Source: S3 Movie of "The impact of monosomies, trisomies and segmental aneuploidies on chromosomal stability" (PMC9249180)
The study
The authors made a panel of clones with abnormal chromosome numbers from human hTERT-immortalised retinal pigment epithelial cells (RPE-1) with stable shRNA knockdown of p53. Clones came from single cells after brief treatment with Mps1 and CENP-E inhibitors. They test how different kinds of aneuploidy affect the fidelity of chromosome segregation.

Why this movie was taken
It is one of three example movies from the live imaging used to score how cells in the parental line and the clones divide. Single greyscale panel of 148 x 148 pixels, 26 frames, showing DNA; according to the methods, DNA was visualised with the dye SiR-DNA (0.25 µM). Widefield DeltaVision Elite, 20x 0.75 NA lens, 2x binning, 37°C. The methods give one image every 5 min; no clock or scale bar is printed in the frames shown. The caption does not say which clone, or whether the parental line, is filmed.

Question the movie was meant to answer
How does the DNA of the dividing cell arrange itself and separate during mitosis, and what do the nuclei look like afterwards?

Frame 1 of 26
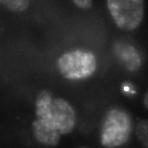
These are RPE-1 epithelial cells whose p53 has been knocked down, so a cell that mis-segregates chromosomes is less likely to arrest and can keep cycling with the wrong number. SiR-DNA binds DNA in living cells, so its signal follows chromatin and its compaction; spindle, kinetochores, envelope and cell borders must be inferred. Normally, condensed chromosomes are released when the nuclear envelope breaks down, captured by microtubules and aligned at the spindle equator. The checkpoint delays anaphase until kinetochores are attached, but it detects merotelic attachments poorly, and these can leave chromatids lagging. The film tests whether this cell's chromosomes align and part cleanly, and whether the daughters rebuild single, intact nuclei.

The central cell is probably in late G2 or early prophase: its chromatin is brighter and coarser than in most neighbours, as expected of a replicated genome starting to condense, yet it keeps a smooth oval outline, suggesting an intact envelope. One still cannot prove entry into mitosis. The surrounding nuclei have the duller, finer-grained chromatin of interphase. The lobed mass beside it could be one misshapen nucleus or several overlapping ones, and the tiny, intense body is probably pyknotic DNA from a dead cell.

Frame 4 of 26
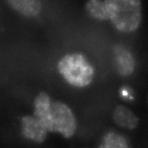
The central cell is still preparing its genome for mitosis, in late G2 or prophase, and has not visibly crossed into prometaphase. Over about 15 minutes its nucleus barely changes: it stays a slightly elongated oval of nearly constant size, and its chromatin is hardly coarser overall than at the start. The clearest change is a dark hollow that appears within about 5 minutes, is deepest at about 10 and is still visible now, with clumped chromatin around it. The hollow is most likely a nucleolus, which excludes the dye and normally disassembles late in prophase. An early prometaphase ring of chromosomes around a forming spindle could look similar, but the chromatin has not pulled into a smaller, brighter mass, and its edge remains continuous. The envelope is therefore probably still intact, keeping most spindle microtubules away from kinetochores. Condensin and rising Cdk1 activity would be expected to drive compaction, but neither is seen here, and little compaction can be shown yet.

The lobes of the neighbouring mass shift apart while still touching, which favours several overlapping nuclei in motile cells over one misshapen nucleus. Other neighbours also migrate but remain in interphase.

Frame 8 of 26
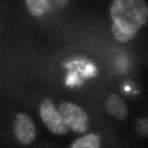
The cell has crossed from prophase into prometaphase: the envelope has very probably broken down and its chromosomes are being captured and moved by the spindle. The hollow fades first while the nucleus stays round, as expected if it was a nucleolus dissolving late in prophase. Chromatin then thickens into coarse clumps. Over the last 5 to 10 minutes the smooth boundary gives way to a deep indentation, then to a smaller, brighter, bent mass with ragged projections, probably chromosome arms. Breakdown most likely fell just before or as the notch opened.

The chromatin-poor notch may be where the spindle pushes in, with chromosomes arranged around it, a common prometaphase geometry; the spindle itself is unlabelled. The two dense clumps are not separating sister sets, because chromatin still joins them and no plate has formed. The checkpoint should still be active, and this disorder is normal so early, so it says nothing yet about segregation errors.

One nucleus has separated from the neighbouring mass, supporting overlapping nuclei.

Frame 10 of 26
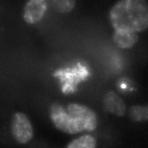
The cell is still in prometaphase, but its chromosomes are gathering into a three-armed figure instead of a single bar, which raises the possibility of a multipolar spindle. Over 10 minutes the thinner chromatin between the two dense clumps fills in, and three ragged arms now meet at a common centre. A Y-shaped array is what three spindle poles would produce, with one pole in each gap and chromosomes held between each pair. The notch I read as the spindle pushing in may therefore be only one of three such gaps.

The poles are unlabelled, so a bipolar spindle with a bent plate or unfinished congression remains possible. If there are extra poles, they could come from surplus or fragmented centrosomes, which p53 loss helps cells tolerate. Extra poles that later cluster into two typically leave merotelic attachments. No chromatids have separated, so anaphase has not begun.

Neighbouring nuclei slide over and past one another, still in interphase.

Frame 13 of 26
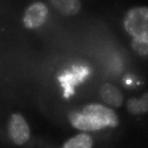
The cell is still in prometaphase or an unfinished metaphase, but its chromosomes have moved from a three-armed array to a two-armed chevron. Over 15 minutes the shortest arm is drawn into the mass, mostly within the first 5, while the other two brighten, as expected when kinetochores pull chromosomes toward shared equators.

Losing the third arm does not rule out three poles. If the two poles on the convex side lie close together, or are drawing closer, few chromosomes can sit between them, while each still shares a plate with the third pole in the hollow of the bend; that arrangement gives a chevron. The alternative is a bipolar spindle whose plate is bent. A plate that was merely slow to straighten should open out, yet the two arms keep nearly the same angle, about 120 to 135 degrees, throughout, so the bend looks stable instead of transitional. DNA alone cannot separate a tripolar spindle from a distorted bipolar one. No chromatids have parted some 30 to 35 minutes after probable envelope breakdown, so the checkpoint may still be holding anaphase back.

Overlapping neighbouring nuclei keep migrating in interphase.

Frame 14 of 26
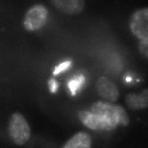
The cell has entered anaphase within the last 5 minutes and is pulling its chromosomes into three sets instead of two, so the spindle is probably tripolar. The checkpoint has evidently been satisfied or bypassed about 35 minutes after probable envelope breakdown, presumably letting separase cut cohesin. In multipolar divisions of transformed human cells, Mad2 can remain on centromeres into anaphase and some sisters stay joined [PMC2289843], so anaphase onset alone does not show that every kinetochore was properly attached.

The geometry fits two poles on the convex side of the chevron and one in its hollow. A compact bar has moved outward from the longer arm and a smaller mass from the shorter one, while a larger, wedge-shaped mass has moved into the hollow. The large set holds about half of the chromatin signal, the bar about 35% and the smallest about 15%. That is what should happen if nearly every chromosome had one sister facing the hollow-side pole and the other facing one of the two outer poles: the large set would be nearly complete, and the outer two would split the other complement. A bipolar anaphase with one fragmented set would give the same shares and remains possible. No clear chromatin bridge or lagging chromosome is resolved between the masses.

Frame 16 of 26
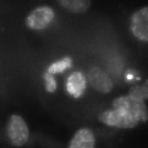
The cell is leaving anaphase for telophase, and its three unequal chromosome sets are starting to become nuclei. In the first 5 minutes they stay compact and the large set moves slightly farther from the other two, by some 10 to 20%, while losing its wedge shape; it then holds that distance. In the next 5 all three swell and dim while interphase neighbours hold their brightness, so chromatin is probably decondensing as Cdk1 activity falls. The large set's smooth oval outline suggests an envelope is re-forming, though this is unlabelled. Its share of the chromatin signal stays at about half, as expected if no DNA passes between sets.

The two outer sets now touch end to end as they expand. They may be enclosed in one bent nucleus or remain two abutting nuclei; shared envelope assembly would require them to lie in the same cytoplasm. Their contact also keeps alive a bipolar division with one split set. The large set parts from the others about as far as the two sister sets do at the same time after anaphase onset in the study's bipolar lagging-DNA example, so nothing here points to an unusually short spindle. Cytokinesis cannot be judged without cell borders.

The faint nucleus now beside the large set is a migrating neighbour, not a fourth product.

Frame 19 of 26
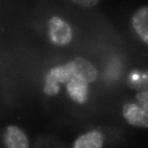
The three chromosome sets are continuing through late telophase toward G1-like nuclei, and they now crowd together as their chromatin spreads. Over 15 minutes all three fade toward interphase brightness, the large one least, while interphase neighbours stay steady; this is consistent with continued decondensation and nuclear import, which swells new nuclei once their envelopes seal. The two outer sets stay joined as a bent, lobed body with a waist where they meet, so their DNA has not rounded into one smooth nucleus.

The large set meets the longer outer set within the first 5 to 10 minutes, and by now all three form an arch, although a dimmer seam still marks that meeting. The large and longer sets draw only slightly closer, and the large and smallest do not approach at all, so the contact owes much to nuclei broadening against each other. It says little about cytokinesis: in the study's bipolar lagging-DNA example the two daughter nuclei also come to lie against each other soon after anaphase. Failed cytokinesis, daughters pressed together while they respread, and overlap in projection all remain possible. The faint migrating neighbour now overlaps the arch too, blurring its boundary.

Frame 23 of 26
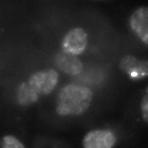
The division products are resolving into three unequal nuclei in early G1, which fits a tripolar segregation. Over these 20 minutes the waist between the two outer sets becomes a narrow dark gap, and the sets are most distinct at about 10 minutes before touching again. They are therefore probably two separately enclosed nuclei, making the single bent nucleus I considered earlier less likely.

The pair then moves away from the large nucleus, opening clear space between them. The pair together still carries about as much chromatin signal as the large nucleus alone. Their joint movement and this even share fit one binucleate daughter beside a mononucleate one, each with roughly half of the DNA, but the share was set at anaphase and does not show where furrows cut. Three daughters, or one cell with drifting nuclei, remain possible without visible membranes; in colon cancer cells, 40–67% of multipolar segregations ended without completed cytokinesis [PMC2719800].

All three nuclei broaden and dim, the large one most, into fine interphase-like texture, probably through decondensation, nuclear import and flattening as the cells respread. No separate micronucleus is resolved. The faint neighbour's nucleus clears the arch, confirming mere overlap.

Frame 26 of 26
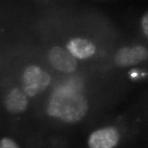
The division products have settled into three separate, unequal nuclei about an hour after anaphase began, the outcome expected of a tripolar division. Over these 15 minutes the smallest nucleus rounds up and draws away from its partner until only a narrow contact or gap remains, strengthening the case for separate envelopes. Their divergence makes my favoured binucleate daughter less secure: they may occupy separate cells, or be drifting within one.

The middle-sized nucleus turns and becomes lobed, with a crease across its chromatin. This is probably an irregular or folded envelope, though overlap within the nucleus could look similar. The large nucleus stays dim and finely textured, as in early G1; the diffuse bulge on it is an out-of-focus neighbour sliding across, not new chromatin, and it makes the nucleus look larger than it is.

The consequence depends on which nuclei share a cell. The smallest holds only about 12 to 15% of the chromatin signal. If the mother was near-diploid, that is less than one haploid set, so a cell with this nucleus alone would almost certainly lack whole chromosomes, and a cell with the middle one alone would also be unbalanced. The large nucleus, with about half, could be nearly balanced, as could a daughter keeping the other two together. p53 loss could let unbalanced cells keep cycling. Chromosome counts, cytokinesis and later fate remain unseen, and no separate micronucleus is resolved.

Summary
An RPE-1 cell condenses its replicated chromosomes, frees them at envelope breakdown, and relies on a spindle to align and part the sisters; SiR-DNA shows only the chromatin. From 0 to about 20 min the nucleus keeps its size and oval outline with little net coarsening, consistent with late G2 and prophase. Envelope breakdown probably falls near 25–30 min, when the chromatin coarsens sharply and a deep notch breaks the smooth outline. The chromosomes form a three-armed array by 45 min and a bent chevron by 60 min. Anaphase begins between 60 and 65 min, with three chromosome sets holding about 50, 35 and 15% of the chromatin signal, most simply explained by a tripolar spindle. From about 75 min the sets decondense, and by 90 min they touch in an arch, then draw apart. At 125 min three unequal nuclei with interphase-like chromatin remain. If the two smaller nuclei enter separate cells, both genomes are almost certainly unbalanced; the large nucleus could be nearly balanced. With p53 depleted, unbalanced cells could keep cycling, but their fate is not shown.

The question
The movie answers this clearly for the arrangement of DNA and partly for the mechanism and outcome. The chromosomes never settle into a straight plate: they form a Y (frame 10), then a chevron whose angle stays near 120–135 degrees (frame 13). They separate three ways (frame 14) and rebuild three unequal nuclei (frames 23–26), the middle-sized one lobed. No clear bridge, laggard or separate micronucleus is resolved, though small ones could be missed at this resolution. A tripolar spindle is probable; a bipolar anaphase with one fragmented set is less likely but not excluded. Poles, chromosome numbers and cell borders are unseen, so the movie cannot say how many daughters formed or whether aneuploidy caused the error.

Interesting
1. The shortest arm of the Y is absorbed before anaphase (frames 10–14), and the large set then carries half of the chromatin signal, as much as the other two together. Two poles lying close together or partly clustering would do this, because nearly every chromosome would then have one sister facing the third pole. A bipolar division with one split set predicts the same shares. Confidence: moderate for the shares, low for the mechanism. Test: image centrin, tubulin and DNA together, with and without inhibition of the clustering motor HSET (KIFC1).

2. Anaphase starts about 35 min after probable envelope breakdown, against roughly 25–30 min in the study's two bipolar example movies, so the distorted array causes at most a modest delay. Multipolar divisions can reach anaphase with Mad2 still on centromeres [PMC2289843], so checkpoint satisfaction and bypass are both possible. Confidence: low to moderate; breakdown is inferred at 5 min resolution, and the two comparison cells are single, error-prone divisions. Test: follow Mad2 or cyclin B1, and compare with many bipolar sister cells.

3. The three sets meet in telophase, then the two outer nuclei move together before diverging (frames 19–26). Daughter nuclei also touch after anaphase in the bipolar lagging-DNA example, so contact alone is not evidence of failed furrowing. Incomplete furrowing could leave one daughter binucleate with about half of the DNA, whereas three separate cells would leave the smallest, with about 15%, probably lacking whole chromosomes. Confidence: low. Test: add membrane and midbody markers, measure DNA content per nucleus, and track the products through the next mitosis.

